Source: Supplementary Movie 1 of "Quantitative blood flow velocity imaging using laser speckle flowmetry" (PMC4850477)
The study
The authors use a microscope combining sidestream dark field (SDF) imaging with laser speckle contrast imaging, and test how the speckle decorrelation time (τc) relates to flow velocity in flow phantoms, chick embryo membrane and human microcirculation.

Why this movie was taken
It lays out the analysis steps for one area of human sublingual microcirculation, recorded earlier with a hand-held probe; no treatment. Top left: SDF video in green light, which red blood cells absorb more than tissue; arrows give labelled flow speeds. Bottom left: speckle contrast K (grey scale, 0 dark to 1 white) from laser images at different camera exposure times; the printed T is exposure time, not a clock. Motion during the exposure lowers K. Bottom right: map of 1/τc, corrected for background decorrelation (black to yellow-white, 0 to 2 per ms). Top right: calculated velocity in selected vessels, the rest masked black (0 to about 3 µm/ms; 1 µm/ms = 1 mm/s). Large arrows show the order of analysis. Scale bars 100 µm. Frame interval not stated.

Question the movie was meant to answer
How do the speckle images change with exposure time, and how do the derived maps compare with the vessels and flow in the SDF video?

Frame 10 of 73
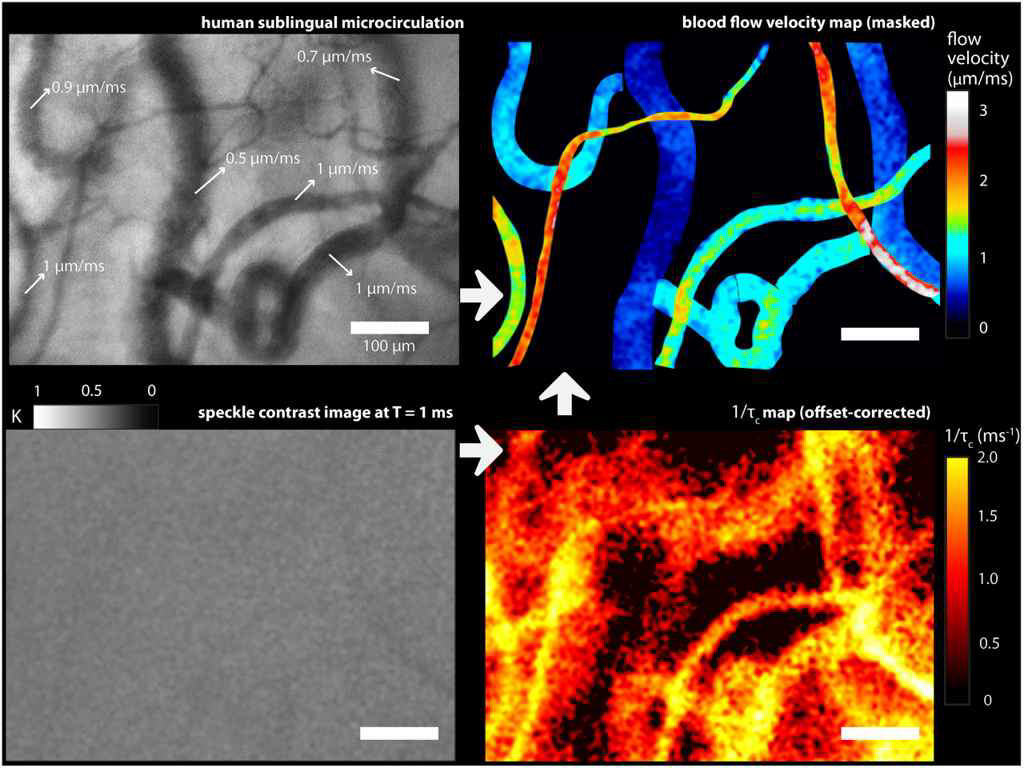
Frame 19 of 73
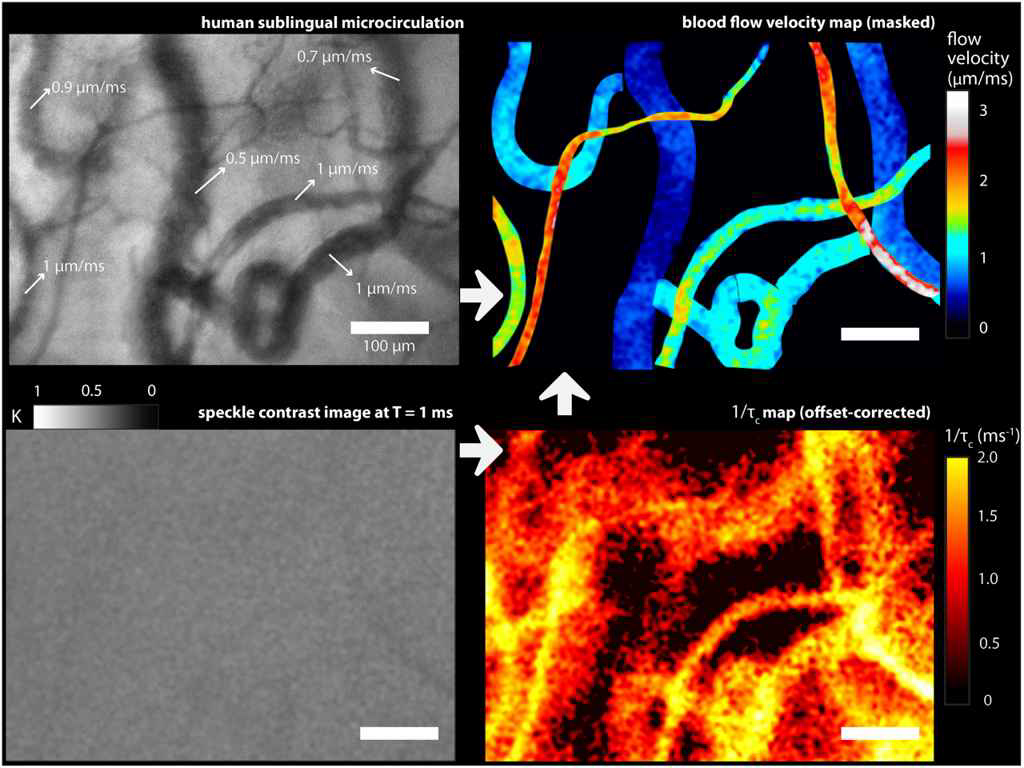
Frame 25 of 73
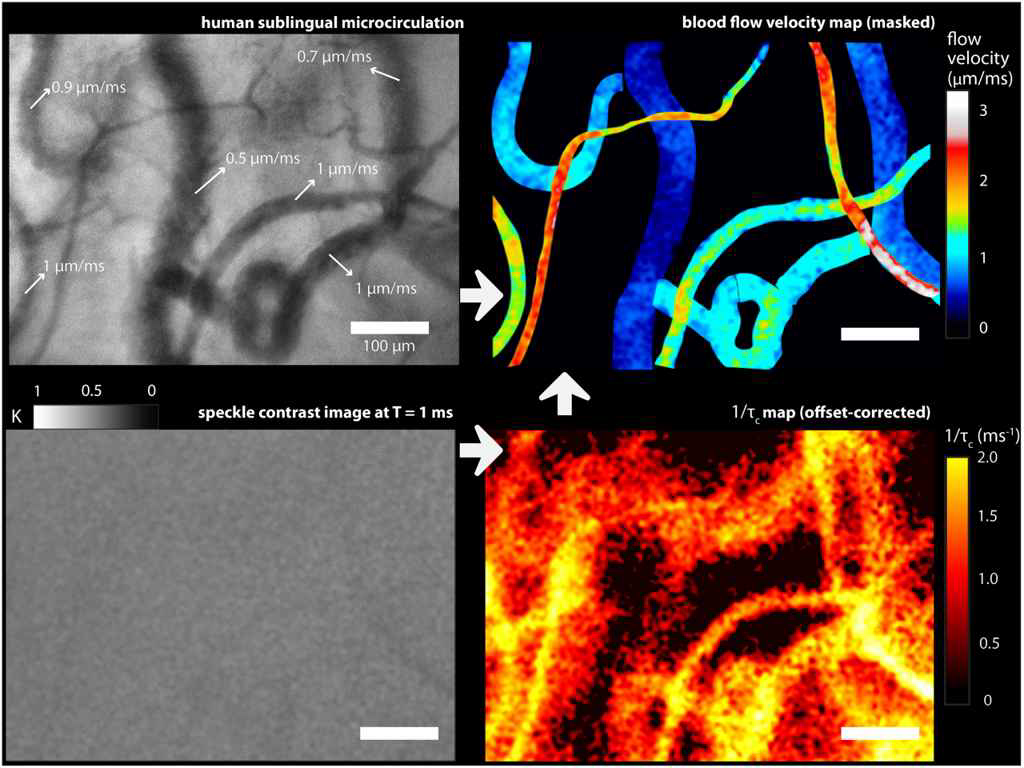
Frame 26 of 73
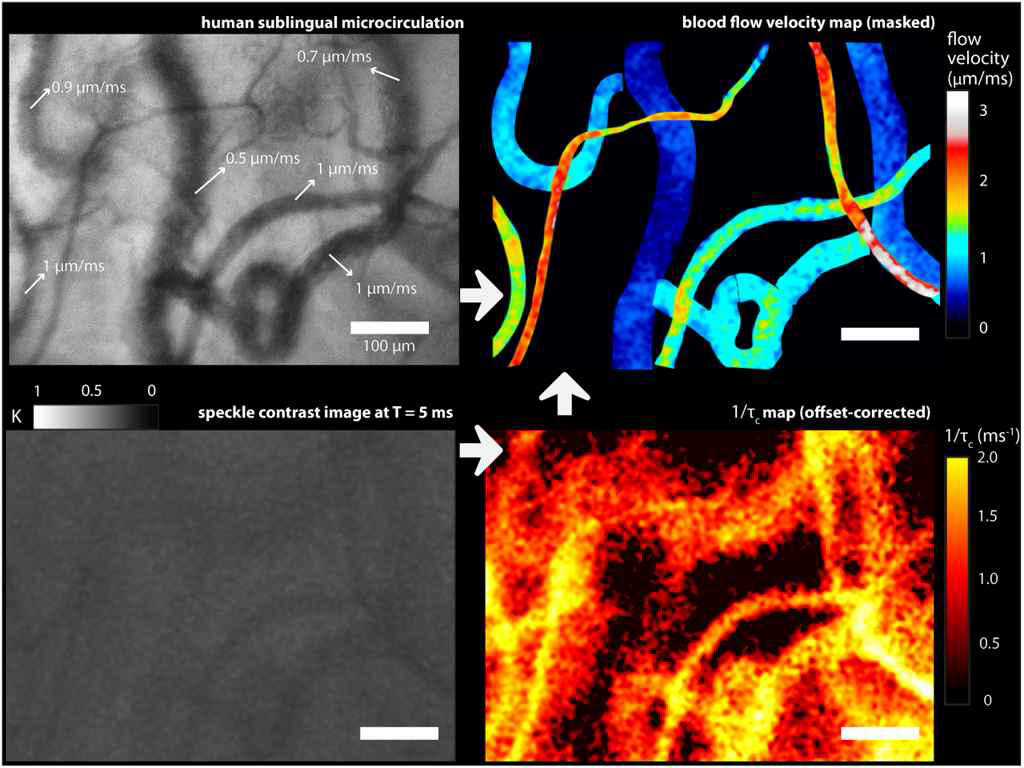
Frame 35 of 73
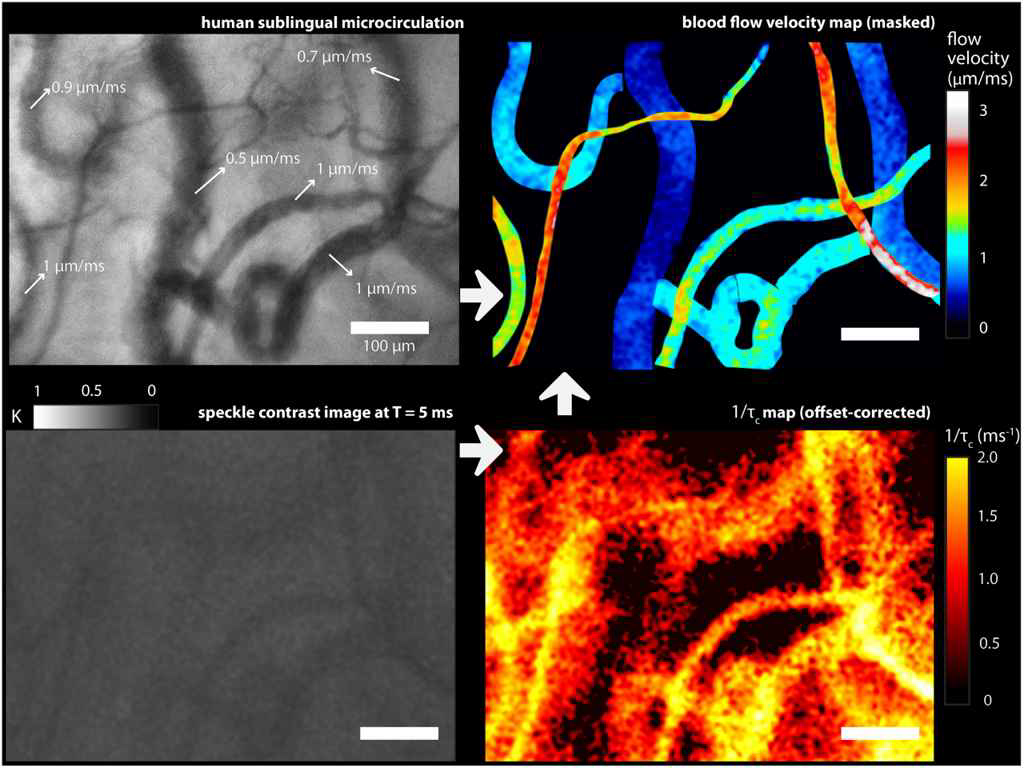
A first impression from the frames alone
Cell-poor gaps may be routed mainly into the lower branch. Seen (earlier frame-by-frame notes): gaps reaching the fork were followed into the lower branch at about frames 4-5, 13-14, 21, 24-25, 45-46, 52-53, 62-63 and 71. The upper branch instead carried slow dark trains and had one long pale spell, from about frame 57 to 63. Known: branch points share red cells, plasma and white cells unequally. Inference: this fork may send whole gaps preferentially into the faster or wider daughter, so the two branches get different temporal patterns of red-cell supply, not just different averages. Gaps may also be harder to notice in the slow upper branch.

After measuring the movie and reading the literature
Most blood gaps enter both capillary branches
At one tiny fork under one human tongue, seven of nine stretches of capillary nearly empty of red cells entered both branches and two were seen only in the faster lower one, so the idea that gaps go mainly one way is not supported.

What could not be tested comes first. Whether gaps are shared in proportion to flow needs true lumen widths, the frame interval and many more gaps. The only other movie has no comparable fork. Everything below concerns one fork in one person.

The slender capillary crossing the wide dark venule ends in a fork, one branch rising and one curving down. The first reader saw pale, red-cell-poor gaps arrive and thought they went mainly down. I registered the SDF panel, traced the three segments and made space-time plots.

The gaps are real and travelling. All nine that could be timed appear in the lower branch a frame later. The claimed sparing of the upper branch does not hold for most: five of nine are also seen there one frame later, and two more empty its mouth, making seven of nine. Two of nine, at frames 13 and 20, look lower-only, and the frame-70 gap fades in the upper branch after entering it. Those cases lean the way the reader proposed, but two against none is not significant.

Detection is also unequal. The lower flow is about twice as fast, so equal time makes a longer gap there, on a quieter background. Spike-in gaps of realistic depth and 0.35-0.5 frame duration were found 81-87% of the time in the upper branch and always in the lower; shallower gaps 43-60% against 96-100%. One or two upper misses in nine are expected from this alone. That this caused the reader's impression is inferred.

Several results weaken my reading. Fixed windows favoured the lower branch strongly. The impressive mouth correlation of 0.86 partly reflected shared pixels; farther apart it falls to 0.66, 0.51 and 0.39, still above the shift maximum of 0.25. Gap 62 arrives when the upper branch is already pale, so only its mouth signal counts.

The upper pale spell is real at frames 58-63 while the lower branch stays full, opposite to routing into the faster branch. Flow there was then slow, but equally slow earlier without paling, so its cause is open.

The paper does not treat this. Figs 1 and 7 show the same field as stills and Fig. 6 gives one value per vessel; text and supplement concern mean speed. The nearest paper, PMC6750893, already describes unequal, fluctuating sharing at capillary forks. What remains is a small human example of a known kind.

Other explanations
1. Whole gaps preferentially sent into the faster daughter. For: 2 of 9 lower-only (13, 20), 0 of 9 upper-only, 70 lost in the upper branch. Against: 7 of 9 enter both; 2 against 0 discordant cases is not significant (sign test p=0.5) and detection favours the lower branch; the long pale spell is in the slower branch. About 0.15.
2. Ordinary uneven red-cell partition adding daughter-specific gaps. For: upper-only pale spell 58-63 with a full lower branch. Against: one episode, no matched parental gap, and equal slowness earlier without paling. About 0.5 as an added contribution (not exclusive of the main explanation).
3. White cells steering gaps: none resolved; cannot tell.
4. Drift or focus: rejected for the travelling gaps. Drift was present at frames 58-60, but the pale spell survives a drift-tolerant measure.
5. Coarse frame timing: a gap crosses the visible feeder in about one frame, so individual matches, especially 12/13 and 50-52, are uncertain. Not excluded.

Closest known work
NEAREST: PMC6750893 (opened in passages): mouse cortex and simulations; red cells share unequally at diverging capillary forks and outflow speeds fluctuate with alternating cell distribution. Same: time-varying sharing at a fork. Differs: gaps not followed one by one, not human tongue.
PMC5114676 (opened in passages): microchannels; cells tend to enter the higher-flow branch, sometimes inverted. Same: uneven sharing. Differs: in vitro, cell flux not gap fate.
PMC13351919 (opened in passages): lingering cells at forks change spacing and create intermittent voids. Same: forks can make daughter gaps. Differs: rigid against healthy cells in animals.
PMC11480766 (opened, word search gave no match). PMC7571285 and PMC6941945: seen in search only.
LEFT AS NEW: only a nine-gap description at one human sublingual fork; no new principle.

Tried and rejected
Fixed one-frame windows at the fork went against my reading: mostly lower-branch flags, summed deficit 2.26 lower and 0.41 upper, correlation 0.43 against shift maximum 0.35. Not used as the main test because gaps straddle the window and upper speed varies.
Thresholded runs: 23 lower and 15 upper pale runs; not used as routing rates because sensitivity is unequal.
First drift-tolerant power test assumed 0.8 emptiness and was optimistic; redone at 0.4 and 0.55.
Mouth correlation 0.86 was inflated by shared pixels; redone away from the fork.
Gap 62 next-frame upper signal withdrawn because of the existing pale spell.
Slow upper flow as cause of the pale spell: dropped.

